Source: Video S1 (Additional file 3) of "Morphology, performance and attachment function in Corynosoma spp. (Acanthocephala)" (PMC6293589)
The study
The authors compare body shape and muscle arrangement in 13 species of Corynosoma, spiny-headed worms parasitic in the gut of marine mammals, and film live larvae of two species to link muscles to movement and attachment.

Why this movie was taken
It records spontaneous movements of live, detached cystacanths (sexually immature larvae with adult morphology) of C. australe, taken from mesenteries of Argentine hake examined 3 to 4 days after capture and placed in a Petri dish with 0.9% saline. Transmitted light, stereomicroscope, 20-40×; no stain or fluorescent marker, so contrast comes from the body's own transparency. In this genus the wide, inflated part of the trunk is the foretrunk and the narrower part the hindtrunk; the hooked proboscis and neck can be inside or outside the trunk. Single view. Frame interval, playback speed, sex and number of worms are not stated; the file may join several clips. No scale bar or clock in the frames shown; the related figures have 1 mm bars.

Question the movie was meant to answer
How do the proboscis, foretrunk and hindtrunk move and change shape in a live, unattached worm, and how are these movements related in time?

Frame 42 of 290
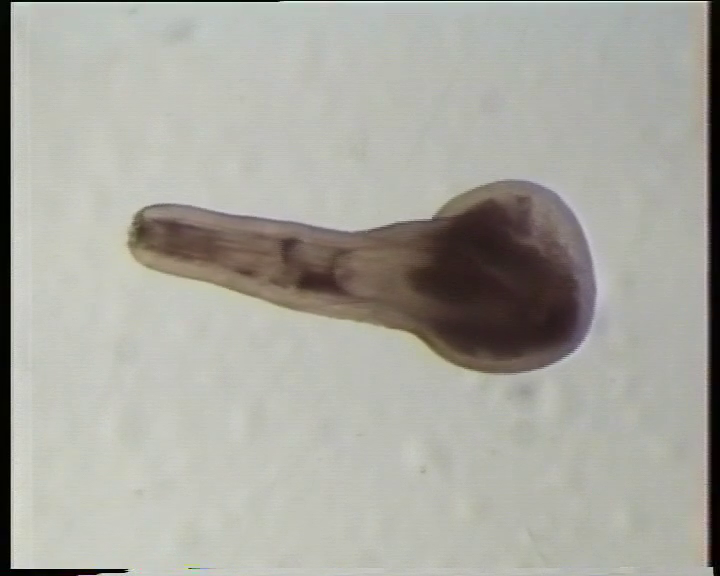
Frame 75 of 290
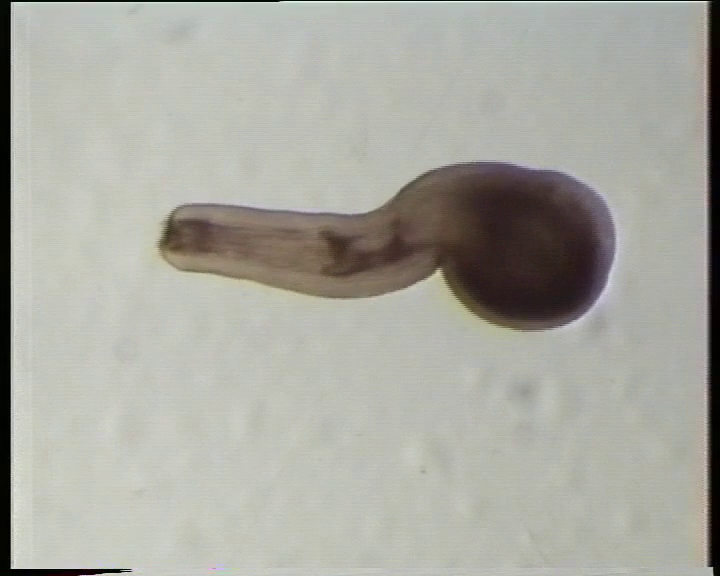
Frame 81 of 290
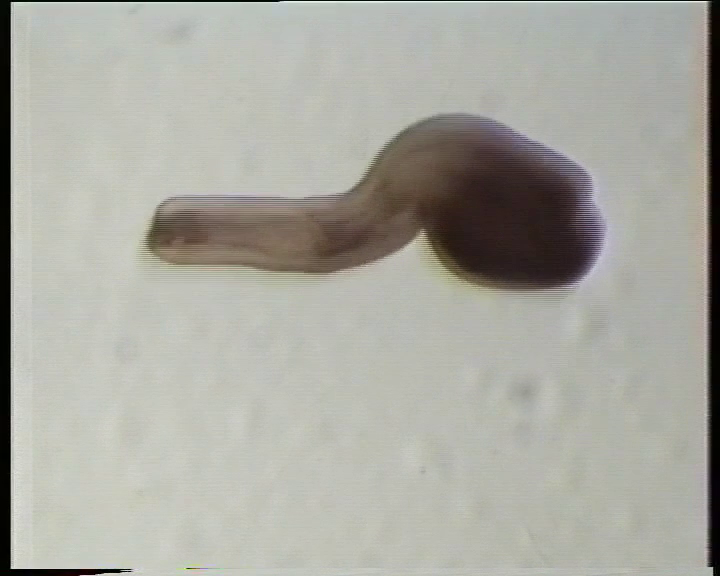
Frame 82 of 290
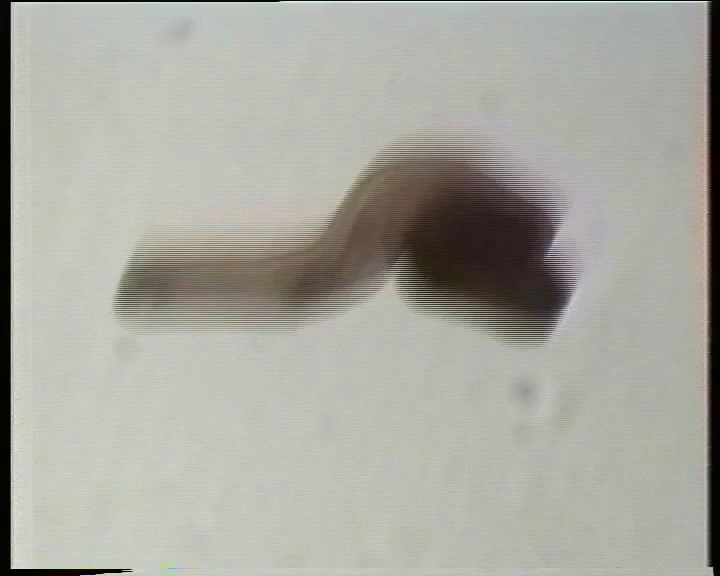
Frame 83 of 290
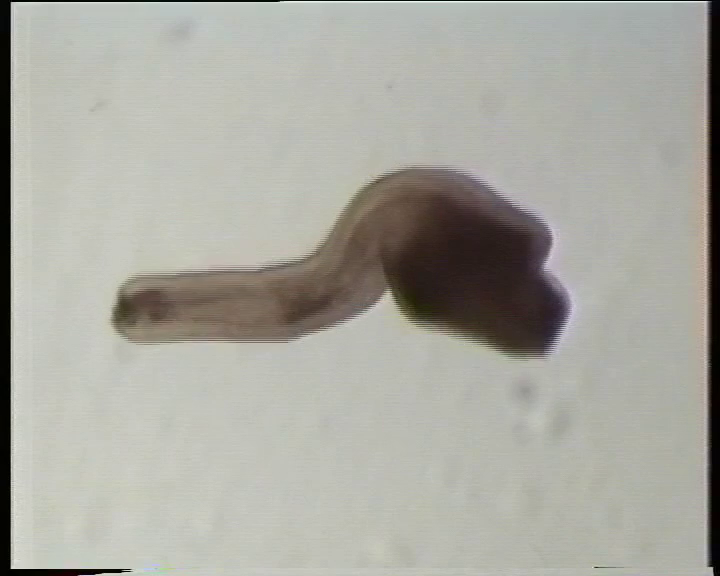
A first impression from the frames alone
Hindtrunk contents and proboscis state run out of phase, like a two-step loop. Seen: the hindtrunk is dark with the proboscis stowed (frame 1), pale with it still stowed (frame 81), pale with it out (frames 108-116), dark with it still out (frames 141-157), and dark again with it nearly stowed (frames 218-290). All four combinations occur, and refilling starts only after the proboscis is already out. Inference: a simple volume exchange, in which eversion empties the hindtrunk and withdrawal refills it, does not fit. There may be separate loading and release phases, for example gathering contents forward to free the foretrunk for cone formation, then sending them back once the hooks are out. The background does not mention such internal transport, and only one cycle is seen here.

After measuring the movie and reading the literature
Hindtrunk usually empties before eversion, refills before withdrawal
In 6 of 8 filmed cycles a spiny-headed worm larva clears dark material from its rear half before pushing out its hooked snout and takes it back while the snout is still out, a sequence the authors already described and drew.

No second view, tracer or pressure record exists, so cause is inferred throughout. What can be measured is the order of events.

In the main movie the hindtrunk lightens and darkens out of step with the hooked snout. Its optical density falls from 0.32 to 0.23 by frame 58, while nothing protrudes. It stays low through cone formation and eversion, begins to rise at about frame 128 with the proboscis fully out, reaches 0.32 by frame 157 and stays high during withdrawal. Half-times are 32 for draining, 102 for protrusion, 136 for refilling and 193 for withdrawal. The first reader's loop is therefore real, although refilling is gradual and a dark patch at the rear tip never leaves.

Across three movies of C. australe there are eight complete cycles. A clear drain before protrusion occurs in 7 of 8, refilling before withdrawal in 7 of 8, and both in 6 of 8. One exception, in S3 near frame 409, starts with the hindtrunk already pale. The other, S3 frames 150-390, drains normally, but after a brief darkening the rear stays pale and wide while the proboscis is out and darkens only after withdrawal. The number of worms is unknown, and Video S4 shows no eversion in the frames viewed.

Rolling is the main rival. The worm does roll in places, including early in the main movie and in the exceptional S3 cycle. However, absorbance per unit length, which simple rolling should nearly conserve, falls 17-31% in 7 of 8 cycles, and in several cycles dark material can be followed back through the waist while the pose hardly changes. Brief focus and position shifts do not explain the trend.

The best explanation is a hydrostatic cycle. The hindtrunk is 4-12% narrower around the pale phase in all eight cycles, consistent with circular muscles squeezing its contents forward, after which the presoma unfolds. Relaxation then lets the contents return. Whether the dark material is fluid or loosely held organs is untested, and the exceptional cycle shows that return before withdrawal is usual, not obligatory.

This is in the source paper. Its Results say contraction 'squeezes fluid forwards', cite this very video, and say that once the proboscis is everted the fluid 'moves passively backwards, reaching even the posterior tip of the hindtrunk', before the neck retractors act. Figure 6 shows what appears to be this cycle with 'Internal fluid' labelled, and Figure 7 shows another. The summary of Hammond's work gives the parent mechanism. Only the measured lags and the exceptions are added here, a modest refinement.

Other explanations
1. Rolling, with organs turning edge-on. No second view exists, so it is not excluded directly. For: the worm rolls between main frames 1 and 81, and rolls in S3 frames 211-259 and 370-385. Against: OD per unit length, which simple rolling should leave nearly unchanged, falls 17-31% in 7 of 8 cycles, and backflow is seen at nearly constant pose. About 0.08 as the main cause; it may add to the early drain in the main movie and to S3 frames 211-259.
2. Simple exchange (in = dark, out = pale). Against: refill precedes withdrawal in 7 of 8 cycles by 42-72 frames; zero-lag r is 0.02, -0.10 and 0.10. For: the S3 cycle at 150-390 behaves nearly this way. About 0.03 as the general rule.
3. Focus, exposure or video artefact. Against: stable background, brief blur only. About 0.01.
4. Dark material is solid organs pulled by muscles or ligaments rather than carried by fluid. For: pale oval bodies move with it. Not excluded, about 0.2; compatible with the same phase order.

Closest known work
PMC6293589 (source, opened): same movies, same order, same explanation; lacks a measured time course and cycle counts.
Hammond's A. ranae papers (not opened; read only through Additional files 1-2): trunk circular muscles force the presoma forward, the proboscis everts, then muscles partly relax with the proboscis still out. That summary describes no visible backflow along the trunk.
PMC10278000 (passages opened): sipunculid introvert driven by circular-muscle pressure on body fluid; general principle in another phylum.
Left as new: only the lags and the cycle-to-cycle exceptions. Six searches gave nothing closer by title and opening.

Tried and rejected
Isolating the thin proboscis by a small-radius opening failed (mostly zero); protrusion (cone plus proboscis) was used and does show the visible eversions. Total body OD was rejected as a conservation test: the foretrunk is nearly saturated and total OD varies about 20%. My first count left out the S3 cycle at frames 150-390, which goes against the full order; it is now included. The worm touches the frame edge in parts of S2 and S3, where the hind-tip reference and protrusion are approximate. The shifted correlations in a check come from one cycle and are not used as evidence.

